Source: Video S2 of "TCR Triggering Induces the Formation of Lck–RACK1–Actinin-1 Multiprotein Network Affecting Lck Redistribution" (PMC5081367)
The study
The authors ask how the tyrosine kinase Lck is moved within T cells when the T-cell antigen receptor is triggered, and whether the scaffold protein RACK1 is involved. They use microscopy and biochemistry in mouse CD4+ T cells and human T-cell lines.

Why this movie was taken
It follows both proteins live in the same T cells during contact with antigen-presenting cells. The T cells are Lck-deficient Jurkat cells (JCAM1.6) expressing Lck-CFP (shown red) and RACK1-mCitrine (shown green); yellow means both signals overlap. The relative amounts of the two proteins can differ between cells. The presenting cells are RAJI B cells labelled with the far-red dye DDAO-SE (shown blue) and loaded with the superantigen SEE. Single merged panel, live fluorescence microscopy at 37°C, one image every 15 s; the printed clock runs from 0 to 18 min. No scale is given.

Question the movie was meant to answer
Where are Lck and RACK1 in the T cell before and during contact with a B cell, and does the distribution of either change over time?

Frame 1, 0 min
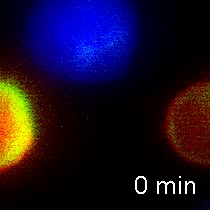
The T cells here have not yet engaged the B cell, so this frame gives the resting layout of Lck and RACK1. Two JCAM1.6 T cells flank one Raji cell, with dark gaps between them and no flattened interface. Lck is known to be anchored to the inner leaflet of the plasma membrane by lipid groups, with a further pool on internal membranes. When SEE bridges MHC class II on the B cell to the T-cell receptor, Lck phosphorylates the receptor's CD3 and zeta chains and then ZAP-70, starting the signal. RACK1 is a WD-repeat scaffold, largely cytosolic and ribosome-associated, that can hold kinases near their targets. Because these cells lack their own Lck, the tagged protein supplies the kinase. The experiment asks whether contact moves either protein toward the synapse, and whether they move together.

The weakly expressing T cell carries Lck along its edge and diffusely inside, with sparse RACK1 signal, partly just beneath that edge. The brighter T cell holds abundant RACK1 in a broad peripheral band, overlapping Lck, while Lck dominates deeper inside. The band looks RACK1-rich on the side toward the B cell, but Lck runs past RACK1 on the opposite side by a similar amount, as expected if the cell moved between the two exposures. That apparent polarity is therefore not reliable; the band itself may simply be cytoplasm around the nucleus. Out-of-focus blur and differing expression mean overlap here cannot establish binding.

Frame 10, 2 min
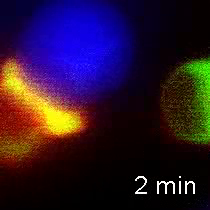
The T cell that was bright in both proteins has engaged the B cell and is building a synapse. Within the first minute it pushes a protrusion along the Raji surface, and by 2 min the round cell has flattened into a broad interface. This spreading is typically driven by Arp2/3-dependent actin assembly downstream of the T-cell receptor, though actin is not labelled here.

Lck and RACK1 both fill the protrusion, then form a band along the contact with a bright accumulation at its leading end. The peripheral band away from the B cell has faded to a dim patch, which favours redistribution toward the contact. They arrive without a resolvable lag, so neither can be said to lead. Cytoplasm pushed forward past the RACK1-poor interior, probably the nucleus, could also enrich both, especially in the thick leading end.

The weakly expressing T cell left the field; the RACK1-rich, Lck-poor cell now opposite is probably a different one, still unengaged.

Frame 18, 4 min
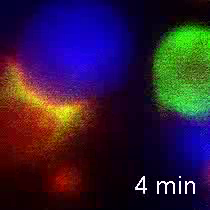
The engaged T cell is now holding and reshaping its synapse: its leading edge stops advancing and the interface bends into a shallow cup fitting the Raji surface. Lck and RACK1 stay together along that contact for the whole interval, so their enrichment outlasts the initial push. The thick leading accumulation stays bright past 3 min, then shrinks into a thinner band with an arm running back along the cell's flank, while Lck still dominates the interior. RACK1 signal over the conjugate falls by about a third, mostly near the end, whereas total Lck signal falls only about a tenth. Loss of the RACK1-rich bulge from the focal plane or faster bleaching of mCitrine could explain the difference, so it need not mean RACK1 has left the contact.

The RACK1-rich T cell shifts from a one-sided crescent to a ring around a RACK1-poor centre, probably its nucleus. This begins before a second Raji cell appears beside it, showing that cell rotation or nuclear movement may redistribute RACK1 without visible contact. Their overlapping edges do not yet establish a synapse. Parts of further T cells enter at the margins, one with an Lck-rich, RACK1-poor process reaching toward the engaged T cell; none visibly touches a Raji cell in this interval.

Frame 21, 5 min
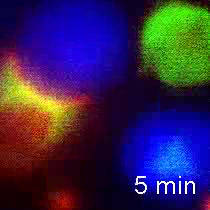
The engaged T cell keeps its synapse and redistributes material within it. The bright joint Lck and RACK1 signal shifts from the leading end toward the middle and rear of the contact, where the band thickens and brightens. That argues against bleaching as the main cause of the earlier dimming, although focus may still contribute. At the leading end, a thin Lck-rich tip now extends past the RACK1 signal, and a faint Lck-rich fringe faces the Raji cell along the contact. This would fit membrane-anchored Lck with RACK1 mostly in the cytoplasm beneath, so the two are enriched together without matching exactly, though blur limits this reading.

The RACK1-rich T cell separates from the second Raji cell without forming a stable synapse. Its RACK1 returns to a crescent on the side away from that cell, probably as the nucleus shifts or the cell turns. The mCitrine-channel signal over this Raji cell is probably autofluorescence or an overlapping T cell, not transferred RACK1.

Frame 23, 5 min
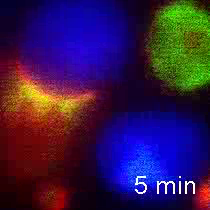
The engaged T cell is tightening its cup around the Raji cell, and Lck and RACK1 now look layered at the synapse. Lck forms a sharper, nearly continuous rim along the curved contact, reaching both edges of the cup, while the joint Lck and RACK1 signal lies just behind it. Lck already ran slightly beyond RACK1 all round this cell before contact, by about a twentieth of a cell diameter, as membrane-anchored Lck outside cytoplasmic RACK1 would. At the contact the lead is now about twice that, so the layering is probably real. It is only slightly wider than at 2 to 4 min, however, and an obliquely viewed interface could broaden it. The joint band first stays bright, then dims and breaks into two patches, probably as cytoplasm rearranges or focus shifts, so loss of either protein from the contact is not shown.

The unengaged RACK1-rich T cell changes again, its crescent giving way to weaker accumulations at opposite sides of a RACK1-poor centre. Its RACK1 therefore keeps shifting without a synapse.

The second Raji cell moves toward the engaged T cell carrying its mCitrine-channel patch along. The first Raji cell showed a similar, fainter patch at 0 min that has since faded, so autofluorescence or dye bleed-through is likelier than an overlapping T cell.

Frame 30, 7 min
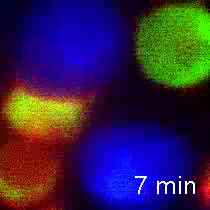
The engaged T cell is consolidating its synapse, gathering Lck and RACK1 into one thick band beneath the Raji cell. Around 6 min one joint patch brightens and another appears toward one edge of the cup; the patches then merge across most of the contact. This recovery supports the earlier view that dimming was not protein loss. The Lck-rich rim is fainter by 7 min, and the band is much deeper than a membrane, so it probably includes cytoplasm and perhaps internal Lck-bearing vesicles, as well as out-of-focus membrane. A weaker joint crescent also appears beyond the Lck-dominated interior. If it belongs to this cell, as seems likely, polarization is incomplete and the two crescents bracket the nucleus.

The unengaged T cell pushes out a RACK1-rich protrusion toward the second Raji cell, then withdraws it within about a minute without visibly touching. A bleb or probing pseudopod could explain this; either way, cytoplasmic flow can concentrate RACK1 without a synapse, so RACK1 enrichment alone does not prove receptor-driven recruitment.

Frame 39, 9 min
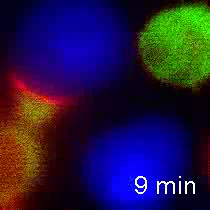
The engaged T cell is now separating Lck from RACK1 at its synapse. Its leading end pulls back along the Raji surface by about a quarter of a cell diameter, narrowing the bright contact, and the thick joint band contracts into a compact patch by 8 min, then dims to a wedge behind the contact. Over the same period Lck sharpens into a thin arc following the Raji surface and extending beyond the wedge. Along that arc RACK1 falls by more than four-fifths while Lck falls only about a tenth, which a focus shift alone would hardly produce. Lck is probably retained at the synaptic membrane by its lipid anchor and local binding, while RACK1-rich cytoplasm drains back. Joint arrival followed by divergence would fit RACK1 helping to deliver Lck, but does not prove it.

The Lck-dominated body brightens and sharpens around 7.5 min, with a RACK1 crescent at its far pole, then blurs again by 8 min. This is too fast for new Lck and probably means the body moved through focus, so some of the wedge's dimming may share that cause. Joint signal now runs from the wedge along the flank of the interior, supporting the view that both belong to one cell.

The unengaged T cell briefly concentrates RACK1 on one side around 8 min, then disperses it, still without forming a synapse.

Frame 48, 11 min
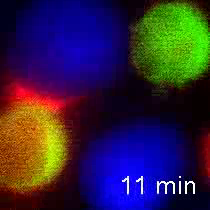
The engaged T cell is rounding up and drawing its body toward the synapse, leaving Lck at the contact while most RACK1 lies elsewhere. The wedge of joint signal dims to a faint neck by about 10 min, as a RACK1-rich crescent that also contains Lck grows on the cell's flank. The body then closes the gap and the neck disappears into its rounded outline. This fits RACK1-rich cytoplasm draining from the contact and collecting beside the RACK1-poorer interior, probably the nucleus. The crescent faces the second Raji cell across a gap, so it need not mark a new synapse.

Lck at the Raji surface persists but broadens from a thin arc into a thick, RACK1-poor cap. Membrane folding or tilting, or Lck-bearing vesicles, could explain this, as could focus or an overlapping RACK1-poor T cell. Retention of Lck after RACK1 leaves remains the simplest reading.

The unengaged T cell gathers RACK1 on the side away from both Raji cells, again without a synapse.

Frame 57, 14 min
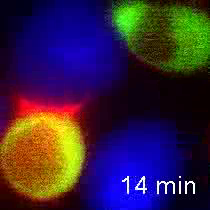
The engaged T cell is maintaining an Lck-rich, RACK1-poor cap at its synapse about 13 min after first contact. The cap persists throughout, and its edges taper outward along the Raji surface. Lck leads RACK1 by nearly a fifth of a cell diameter at the contact but by only about a twentieth along the free flank, so the cap is specific to the synaptic side rather than a displacement between channels. It shifts along with the T cell body, making an overlapping neighbour less likely and continued Lck retention at this contact more likely. RACK1 stays brightest in the flank crescent, but joint signal also forms a thinner ring around the Lck-dominated interior, brightening just beneath the cap by 14 min. RACK1 is therefore not excluded from the synaptic side; cytoplasm around the nucleus probably lies behind membrane-retained Lck. More of the cell entering view and a focus shift could contribute to the fuller ring.

The RACK1-rich T cell now reaches toward the first Raji cell. A thin projection appears around 12 min and thickens slowly; by 14 min the cell has elongated and packed RACK1 into its tip at the Raji edge, leaving a RACK1-poor centre, probably the nucleus, behind it. This may be early engagement, but no matching Lck accumulation or broad interface is visible.

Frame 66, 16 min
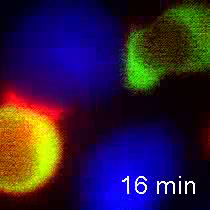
The engaged T cell keeps its Lck-rich synaptic cap while sliding sideways along the Raji surface. The cap travels and tilts with the T cell body, its tapered ends still hugging the Raji cell, which supports Lck retention at this cell's own contact. Its thickness and brightness hardly change as it moves, so the contact keeps its Lck through the slide. RACK1 does not return to the cap: joint signal remains in the ring beneath it and in a flank crescent that brightens by 16 min. That crescent persists as the gap to the second Raji cell widens, so contact with that cell is unlikely to hold it there.

The RACK1-rich T cell has not consolidated its possible contact. Its tip dims and spreads by 15 min into a band lying flat along the Raji edge, then brightens, and RACK1 fills a blunt lobe sliding toward the space between the Raji cells. At its densest the band holds about twice as much RACK1 as the rest of the body, while Lck is much less enriched. RACK1-rich cytoplasm can thus press against a Raji cell without a matching Lck accumulation, which looks more like probing or crawling than a mature synapse, though weak Lck expression limits this reading.

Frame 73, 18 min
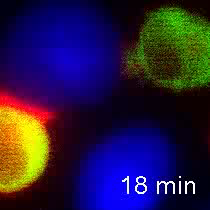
The RACK1-rich T cell packs RACK1 into its Raji-facing lobe, then empties it. The lobe first flattens into a dense band along the first Raji cell, partly cut off from the body by the RACK1-poor centre, probably the nucleus. From about 17 min it shrinks and dims within a minute, while RACK1 fills in around that centre and the body rounds up. This fits cytoplasm flowing back as a pseudopod retracts, rather than stable RACK1 anchoring. A faint stub near the Raji cell keeps its Lck-channel signal as RACK1 there halves, perhaps membrane Lck unmasked as RACK1 leaves. This loosely echoes the engaged cell, but is too weak to show a synapse.

The engaged T cell still holds its Lck-rich, RACK1-poor cap roughly 17 min after contact, with RACK1 brightest in the flank crescent. In this one conjugate, both proteins reached the synapse together, then Lck stayed while most RACK1 moved away. That sequence fits RACK1 assisting delivery, but cannot separate it from cytoplasmic flow.

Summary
T-cell receptor signalling depends on Lck, a membrane-anchored kinase, reaching the contact with the presenting cell. RACK1, a mostly cytosolic scaffold, is a candidate for helping to move it. At 0 min the T cell bright in both proteins was unattached, with RACK1 and Lck overlapping in a peripheral band and Lck dominating the interior. By 2 min it had spread along the Raji cell, and both proteins had accumulated together at the contact. At about 5 min Lck ran only slightly ahead of the joint band, which had thickened by 7 min. From about 8 to 11 min the leading end pulled back, RACK1 nearly vanished from the Lck arc, and the joint signal shrank to a wedge, then a neck, while RACK1 collected in a flank crescent. Lck stayed at the Raji surface as a RACK1-poor cap to 18 min. A second, RACK1-rich and Lck-poor T cell repeatedly shifted its RACK1 and extended and withdrew lobes, without forming a recognizable synapse.

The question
The movie answers partly. Before contact, both proteins share a peripheral band, with Lck also inside (0 min). During contact both distributions change: they become enriched together at the synapse (2 to 7 min), then Lck remains while RACK1 lies mainly in a ring and flank crescent behind it (11 to 18 min). Late on, Lck leads RACK1 by nearly a fifth of a cell diameter at the contact but by only about a twentieth on the free flank, so the separation is not a simple channel offset. The sequence is fairly clear, but comes from one conjugate partly out of view, with focus changes. Overlap does not show binding. The movie cannot tell whether RACK1 carries Lck, because cytoplasm pushed toward the contact could also produce joint arrival, and RACK1 was not removed.

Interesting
The Lck cap outlasts the RACK1 accumulation, from about 11 to 18 min, and travels with the T cell as it slides. Lck may be held by its lipid anchor and local binding partners, without needing bulk RACK1. In osteoclasts, RACK1 is proposed to bind the SH2 domain of the related kinase c-Src (PMC6802652), so a similar link to Lck could be made early and released later; this is a guess. Photobleaching recovery of Lck in the cap, with anchor or SH2/SH3 mutants, would test it.

RACK1 gathers in a flank crescent as the synaptic band drains, and stays there to 18 min. The study's other movie, RACK1 alone in wild-type Jurkat cells, also shows a RACK1-filled protrusion, then a crescent away from the flattened face, although the B cell is not visible there. Cytoplasm displaced by the nucleus or a ribosome-rich region could explain both. Nuclear, ribosomal and centrosome markers, plus a free cytosolic fluorescent protein as control, would distinguish these.

The RACK1-rich T cell packs a lobe against the first Raji cell, with little matching Lck, and then retracts it, leaving a stub by 18 min. Too little Lck might prevent stable engagement, but this is a guess from one cell. Scoring conjugate stability and calcium against Lck level, with and without SEE, would test it.

